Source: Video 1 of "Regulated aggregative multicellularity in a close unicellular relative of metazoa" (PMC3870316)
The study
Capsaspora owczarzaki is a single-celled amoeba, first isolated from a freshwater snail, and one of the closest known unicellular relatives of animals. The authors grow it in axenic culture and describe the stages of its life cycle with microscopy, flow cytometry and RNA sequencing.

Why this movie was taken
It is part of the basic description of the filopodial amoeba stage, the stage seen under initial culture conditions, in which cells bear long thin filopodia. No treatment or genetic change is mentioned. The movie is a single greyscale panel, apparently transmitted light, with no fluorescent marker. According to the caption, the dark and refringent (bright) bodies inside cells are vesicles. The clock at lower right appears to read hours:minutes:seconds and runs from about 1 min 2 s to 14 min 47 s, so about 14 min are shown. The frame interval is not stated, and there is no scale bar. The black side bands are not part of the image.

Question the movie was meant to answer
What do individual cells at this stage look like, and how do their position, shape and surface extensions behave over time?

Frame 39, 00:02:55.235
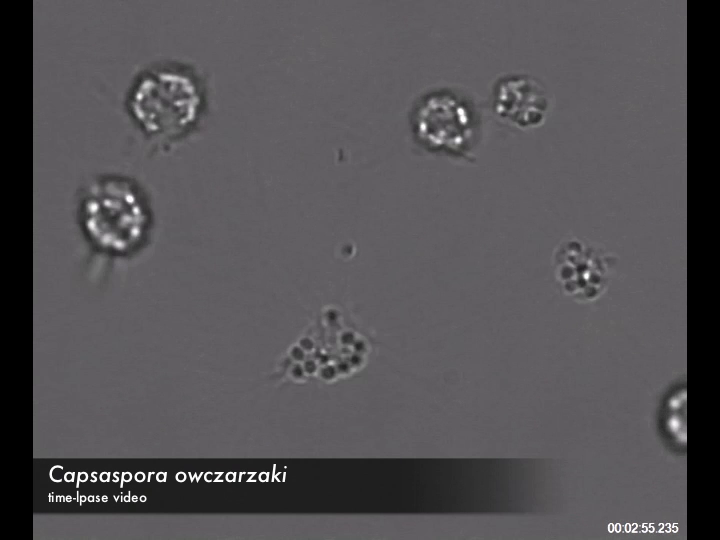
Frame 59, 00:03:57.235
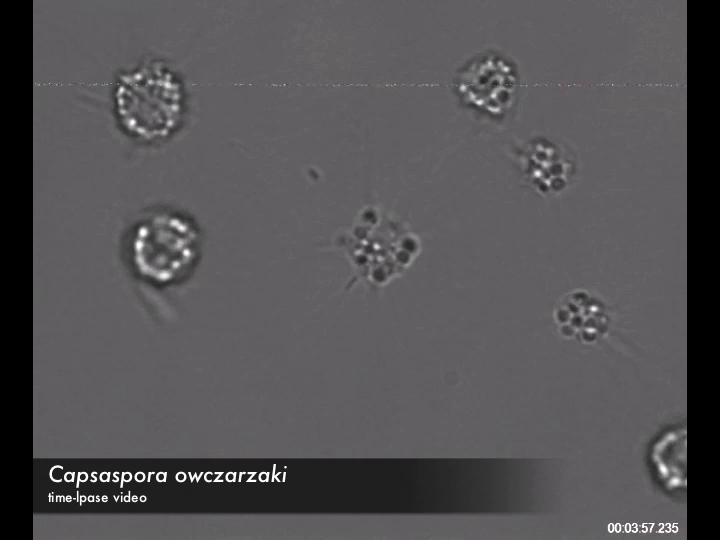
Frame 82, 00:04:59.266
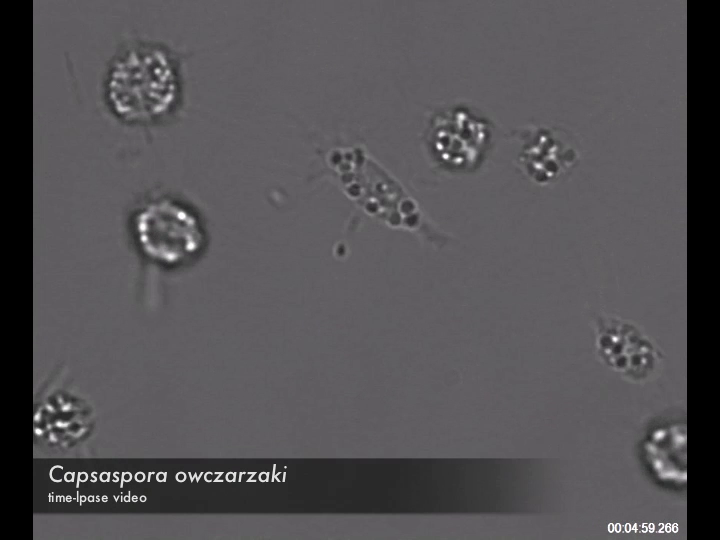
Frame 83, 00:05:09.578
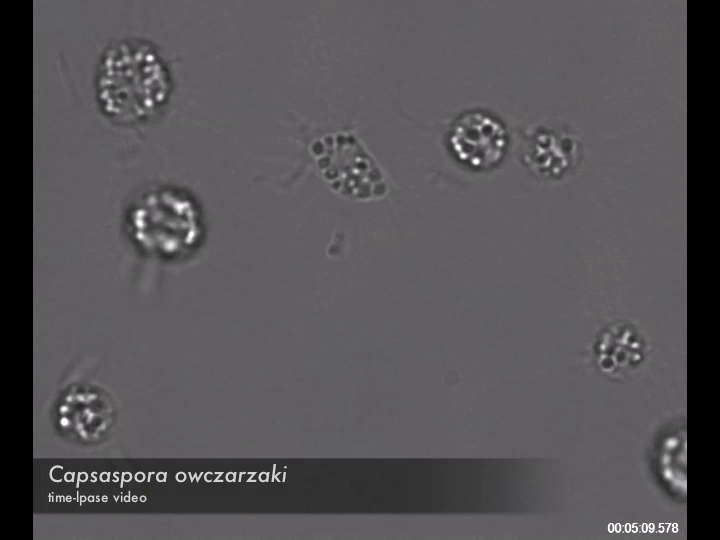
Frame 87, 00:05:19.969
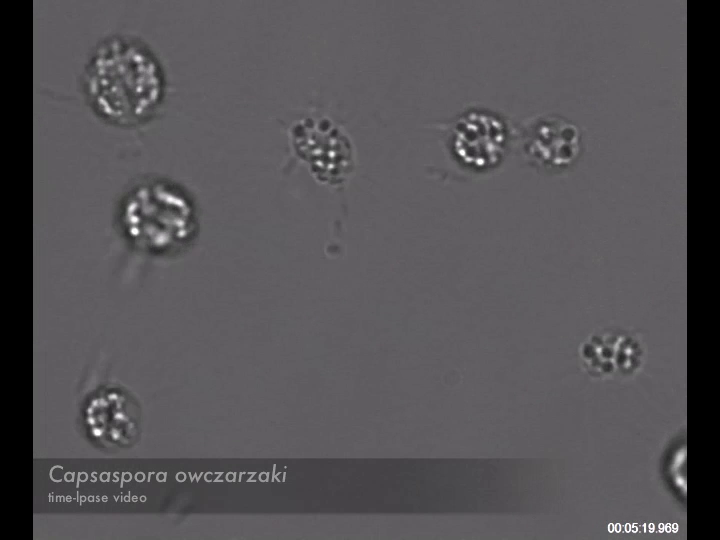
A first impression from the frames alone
A stiff, double-edged rod rides on one amoeba for over 12 minutes and ends up attached by one end. Frames: a straight pair of edges about one cell body long stays with this cell, swings beneath and beside it, and keeps roughly its length. It tapers to one tip at 9:38, is parallel at 13:14, converges again at 13:34, and at 14:47 points straight out from the margin, slightly wider at the far end. Known: Capsaspora filopodia are thin, actin-filled and many per cell, so one thick, permanent, double-edged rod is unlike an ordinary filopodium. Inference: it could be an adhering foreign rod, two rods joined at one end, a hollow cell-made tube, or a shed filopodial bundle. A thin rod out of focus could also look double, so the pairing itself may be optical.

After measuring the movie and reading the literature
Rod beside amoeba only looks double when defocused
A straight rod about as long as the cell body does stay beside one Capsaspora amoeba for more than 12 minutes, but its two edges are a focus effect of what is best explained as one thin rod, and a second of up to nine cells has a similar rod that lies loose beside it.

What the rod is made of cannot be tested here: there is no stain, focus series or scale bar, and the other two movies are too low in magnification.

Capsaspora amoebae carry many thin, actin-supported filopodia. The first reader noticed that one rounded cell seems to carry something else, a straight rod with two edges, for over 12 minutes. The rod is real. It was marked in 68 distinct images, about 10 s apart, and measures 56-61 pixels in 13 of the last 14. It goes with the cell, but loosely: its midpoint follows the cell's steps at r = 0.50, its far end only at 0.28, barely above the shifted control of 0.24. It is not simply planted in the cell. It points outward in some stretches, lies alongside with no visible attachment in others (209-219, 237-247), and the final radial position covers only the last four images.

The double edge is not anatomy. In 44 images with a clear bright core the two lines are 12 to 29 pixels apart, and closer together when contrast is stronger. Within one image they spread from 11 to 27 pixels, from a single dark point at the focused end. Over three successive images the bright core narrows and then turns dark with bright flanks. A simulated single thin rod passing through focus does the same (assumed optics), and a short loose rod in the field also looks double side-on and like a ringed spot end-on. Against this, 13 of 68 images could not be fitted and one image (243) is evenly double along its length. A tube or two joined rods is still unlikely.

A second cell of up to nine, the middle one, has a similar rod. Its gap to the cell is 1.4 pixels at frame 137 and 7-32 pixels in all eight measured images from 147 to 185, yet it stays close. Two further cells are uncertain.

The source paper's text as read does not mention this; its electron micrograph of the filopodial stage includes a straight needle among filopodia, and Figures 2 and 4 add nothing. The nearest paper reports that Capsaspora filopodia break and hold the cell up; another gives filozoan tentacles a rigid actin core. A broken filopodium held among thinner ones is the best reading, but a foreign rod is nearly as likely, because loose rods are present and an axenic label is not a test. Actin, membrane and DNA stains and a check of cell-free medium would decide. The striking part is optical; the rest is modest.

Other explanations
(1) Foreign rod (bacterium, crystal, fibre or serum debris) stuck to or trapped near cells: about 40%. For: short loose rods in the medium and a loose rod staying near the middle cell. Against: axenic culture is stated, which is no test; no division or swimming was identified. Missing test: DNA stain and cell-free medium.
(2) A permanent rigid stalk rooted in the cell by one end: about 12%. For: radial at 110-127 and 267-278. Against: alongside with no visible attachment at 209-219 and 237-247. The far end follows the cell only weakly (r = 0.28), which does not decide, since a hinge would do so too.
(3) Two joined rods or a hollow tube: about 5%. For: frame 243 is evenly double along its whole length, and 13 of 68 images gave no symmetric fit. Against: spacing changes about 2.4-fold, one point at the focused end, contrast inversion, and the same look in a loose short rod. Two rods much closer together than the optical limit cannot be excluded.
(4) Compression, duplicated frames or overlay: below 1%; it moves coherently over about 70 distinct images.

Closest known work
Nearest, PMC6001378 (opened): a membrane marker shows Capsaspora filopodia retracting and breaking and holding the cell off the substrate. Same: broken filopodia in normal culture. Differs and left as new: a cell-length stiff rod staying with a cell for over 12 min, and a second lying loose beside another cell, with identity unproven.
PMC2346548 (opened): filozoan tentacles do not taper and have a rigid core of bundled actin. Same: stiffness. Differs: no loose rods.
PMC7147346 (opened): Ministeria's stalk is a modified flagellum; Syssomonas can discard its flagellum. Same: single stiff or shed process in relatives. Differs: other species.
PMC13171883 (opened): filopodia retraction in aggregation; no shed rods in the passages read.
PMC9170242, PMC10959527, PMC13366479 (opened): nothing on rods in the passages read.
PMC3748353: tried, not in the open collection, so unchecked.

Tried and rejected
The first automatic cell tracker followed the caption bar (31-89) and another cell (93-106); replaced. Axis refinement in a check drifted off in several late images, so only well-aligned strips are quoted; a check refitted all 68 and 13 failed. The 'dark core' label from that fit was not trusted except at 274 and 278. Lengths, angles and rod ends are hand-marked, error several px. The simulation's optics are assumed. 'Similar rods on at least three cells' was narrowed to 2 clear and 2 uncertain. The middle rod of frames 3-21 was not tracked to that of 113-185, so they are not claimed to be one object. Loose short rods were not counted exhaustively. Brownian and active swinging cannot be separated at 10 s sampling (median turn 7.6 deg, maximum 64 deg per image). Literature searches gave no direct match.

